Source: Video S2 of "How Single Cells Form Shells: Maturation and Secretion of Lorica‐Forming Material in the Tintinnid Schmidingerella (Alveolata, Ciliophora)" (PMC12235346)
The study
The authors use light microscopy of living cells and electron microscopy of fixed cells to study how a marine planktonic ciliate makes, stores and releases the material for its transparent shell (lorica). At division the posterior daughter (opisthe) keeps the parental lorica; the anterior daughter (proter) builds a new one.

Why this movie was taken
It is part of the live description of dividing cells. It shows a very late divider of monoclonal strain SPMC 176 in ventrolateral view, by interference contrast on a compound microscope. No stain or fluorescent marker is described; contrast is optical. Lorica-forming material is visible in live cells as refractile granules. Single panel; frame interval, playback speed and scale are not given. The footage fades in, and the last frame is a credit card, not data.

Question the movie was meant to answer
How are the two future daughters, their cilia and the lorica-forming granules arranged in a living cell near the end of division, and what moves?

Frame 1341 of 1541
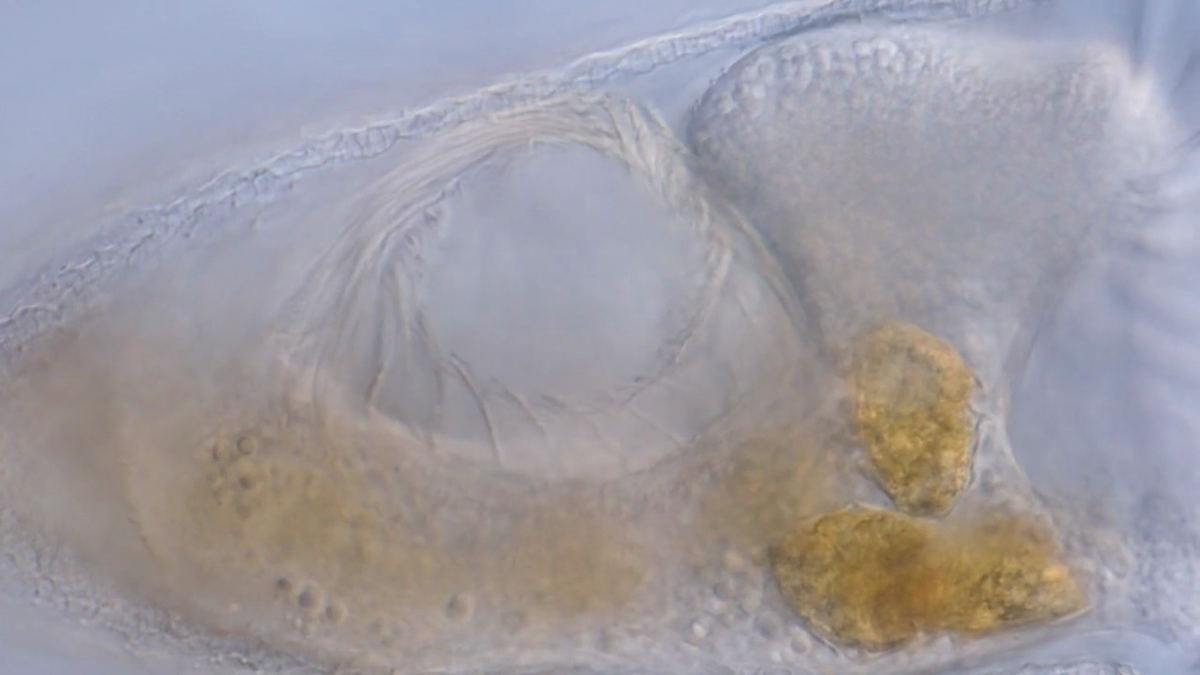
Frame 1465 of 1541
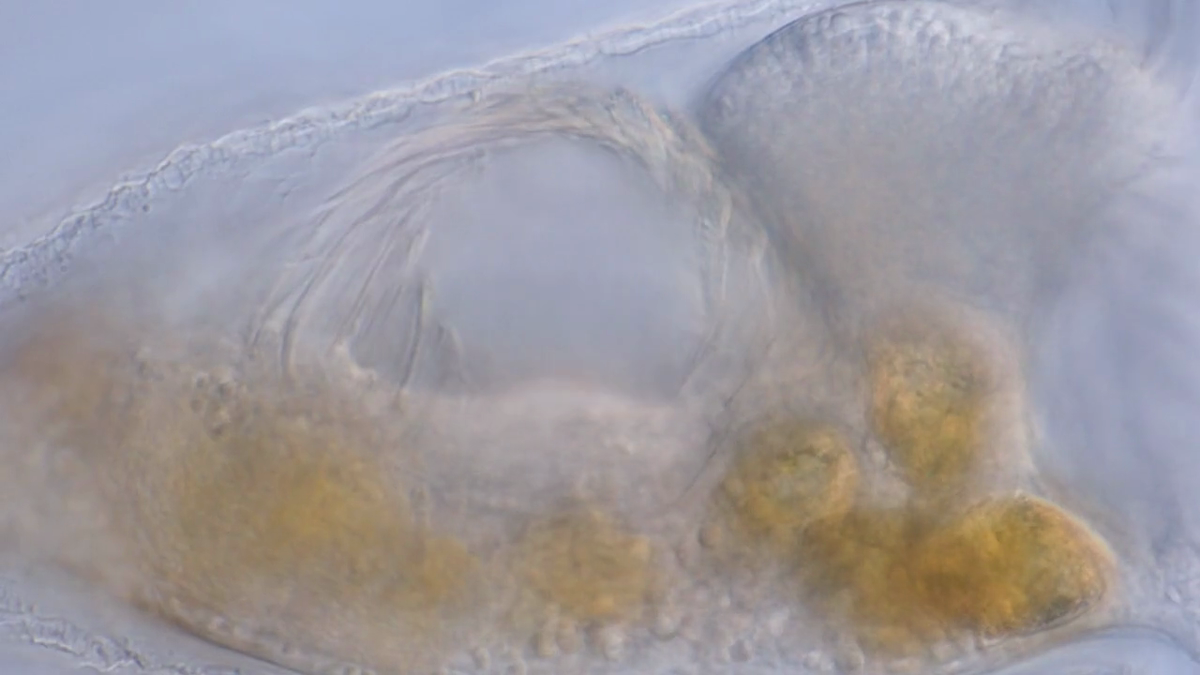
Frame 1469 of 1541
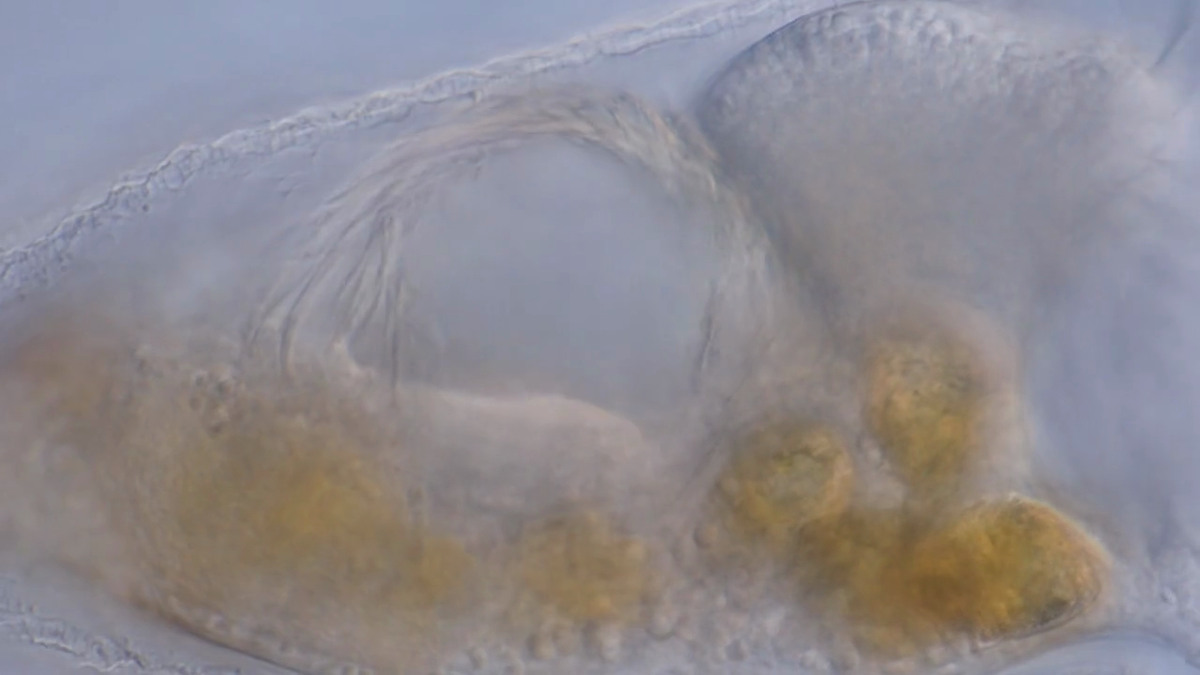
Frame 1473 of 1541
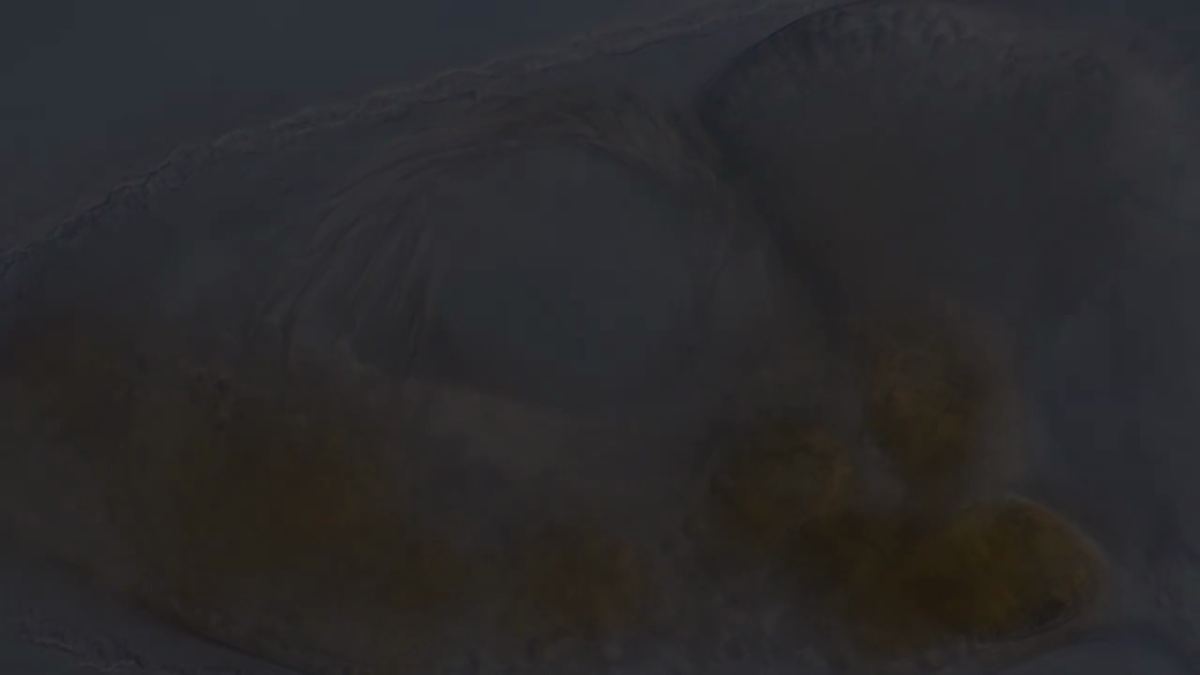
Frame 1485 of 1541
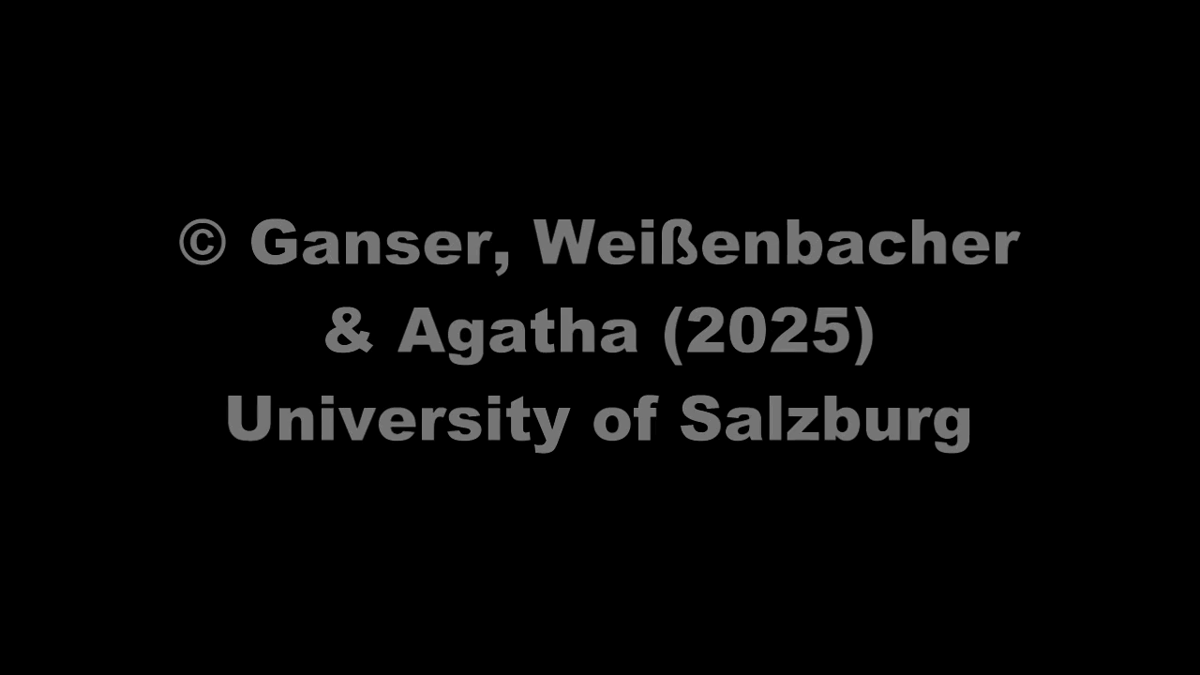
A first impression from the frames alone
The opisthe's oral floor pumps while both daughters still share the lorica. Seen: the smooth pale floor swells into the clear space and drops repeatedly. The bulge is low in 1407 and 1448 and a crisp shoulder in 1469, then falls before the fade-out, while the lorica wall and membranelle bases stay put. Known: peristomial pumping occurs in living tintinnids and is attributed to the endoral membrane (PMC7384128). Inference: the new oral apparatus is already working before fission is complete. It could be rehearsing feeding, moving water under the membranelle roof, or pushing rhythmically against the proter and so helping to part the daughters. Focus reaches this depth only late, so the onset is unknown.

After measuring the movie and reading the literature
New daughter's mouth pumps before division ends
In one shelled single-celled swimmer close to dividing, a pale sheet at the floor of the rear daughter's new mouth rises and collapses about four times while the daughters share the shell, a movement the authors themselves mention in their text.

What could not be tested comes first: there is no fixed-focus recording, no earlier divider as a still control, no resolved endoral cilium and no frame rate. Cause, onset and function are therefore inference, and the finding rests on one cell.

When a tintinnid divides, the rear daughter (opisthe) keeps the shell and needs a new mouth. Near the end of Video S2, a pale sheet on the floor of that mouth forms a hump, becomes a bright shoulder whose right end falls, and rises again, about four times between frames 1408 and 1471. The floor's colour varies about five to ten times more than lumen, cytoplasm and granule controls, though only 2.8 times more than the region just below it. The change does not follow the sharpness of wall, food bodies or granules, and the shell wall only drifts.

Several measurements weaken the details. A second edge stays in place while the sheet falls, so the traced 65 px drop may be a change of layer. The automatic detector finds only two of the four strokes, rhythm passes its null at one of four columns, and the edge tracker also jumps on the still wall. The first reader's low frames, 1407 and 1448, lie beside a hump and a shoulder, and the membranelle bases move by 1-2 px.

The best explanation is the peristomial pumping known in tintinnids, ascribed in this genus to the endoral cilia. A similar sheet swings in one freed proter in Video S5. In an opisthe before separation it was clear in none of the four other movies opened; Video S4 does not isolate the floor.

The source paper already states that in very late dividers 'the peristomial field initiates pumping movements'. The inference that the new mouth works before fission is therefore reported, not new. The caption of this video nevertheless calls the oral apparatus 'ciliated but rather inactive', probably with the folded membranelles in mind. Figures 6 and 7 show the geometry only.

The suggested functions are unsupported. Proter motion shows no specific link to the strokes; its lagged correlations are matched by the opisthe's base and exceeded by the membranelle bases. That test is weak. Feeding or water exchange cannot be judged.

Score: low. This is a described behaviour seen in one cell, with a small mismatch between text and caption.

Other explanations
1. Focus sweep, or membranelle shafts crossing the floor (about 0.08). For: focus moves throughout, a second edge stays in place, membranelle bases move 1-2 px. Against: the same shape sequence returns about four times and sharpness of wall, food bodies and granules does not follow it. The fixed-focus test that would settle it cannot be run.
2. Rhythmic pushing that helps part the daughters (about 0.03 as a function). Proter residual motion has r between -0.19 and 0.08 at lag 0 for three of four traces but -0.07 to -0.19 in y; lagged values reach -0.48. These are matched by the opisthe's base (-0.47) and by the right membranelle bases (-0.54), so they are not specific. n=34 frames with moving focus: a weak test that neither shows nor excludes it.
3. Whole-cell contraction or coverslip stress (about 0.04). Against: wall still, cytoplasm colour nearly constant; opisthe base residual is 0.84 px. Stress altering the stroke is not excluded.
4. Feeding rehearsal or water exchange as function: untested; no particle is seen entering in the frames viewed.

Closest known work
Nearest: PMC12235346 (source, opened, passages read): same stage, same movement in words. What is left: about four strokes made visible in one cell, and the mismatch with the S2 caption.
PMC7384128 (opened): pumping in live Schmidingerella meunieri ascribed to endoral cilia; the passages returned do not concern dividers.
PMC6055699 (opened): pumping of the peristomial field in living Tintinnopsis everta; dividers not mentioned with it.
PMC11853588 (opened): stained dividers, endoral membrane probably formed de novo by middle division; no pumping passage returned.
PMC6736674 and PMC13113931 (opened): no pumping passage returned.

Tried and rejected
Maximum-gradient edge tracking failed by jumping between texture layers. Path tracing and a local tracker replaced it, but path tracing still jumps at 1438 and partly at 1450, and the local tracker jumps on the still wall. A regular rhythm was rejected: one of four columns passes an AR(1) null. One script failed on a library argument and was rerun with a matcher that returned 2.01 px for a known 2 px shift. Proter pushing: no specific coupling. A search for feeding-type activity of a ciliate opisthe before fission gave no match in the titles and openings returned.

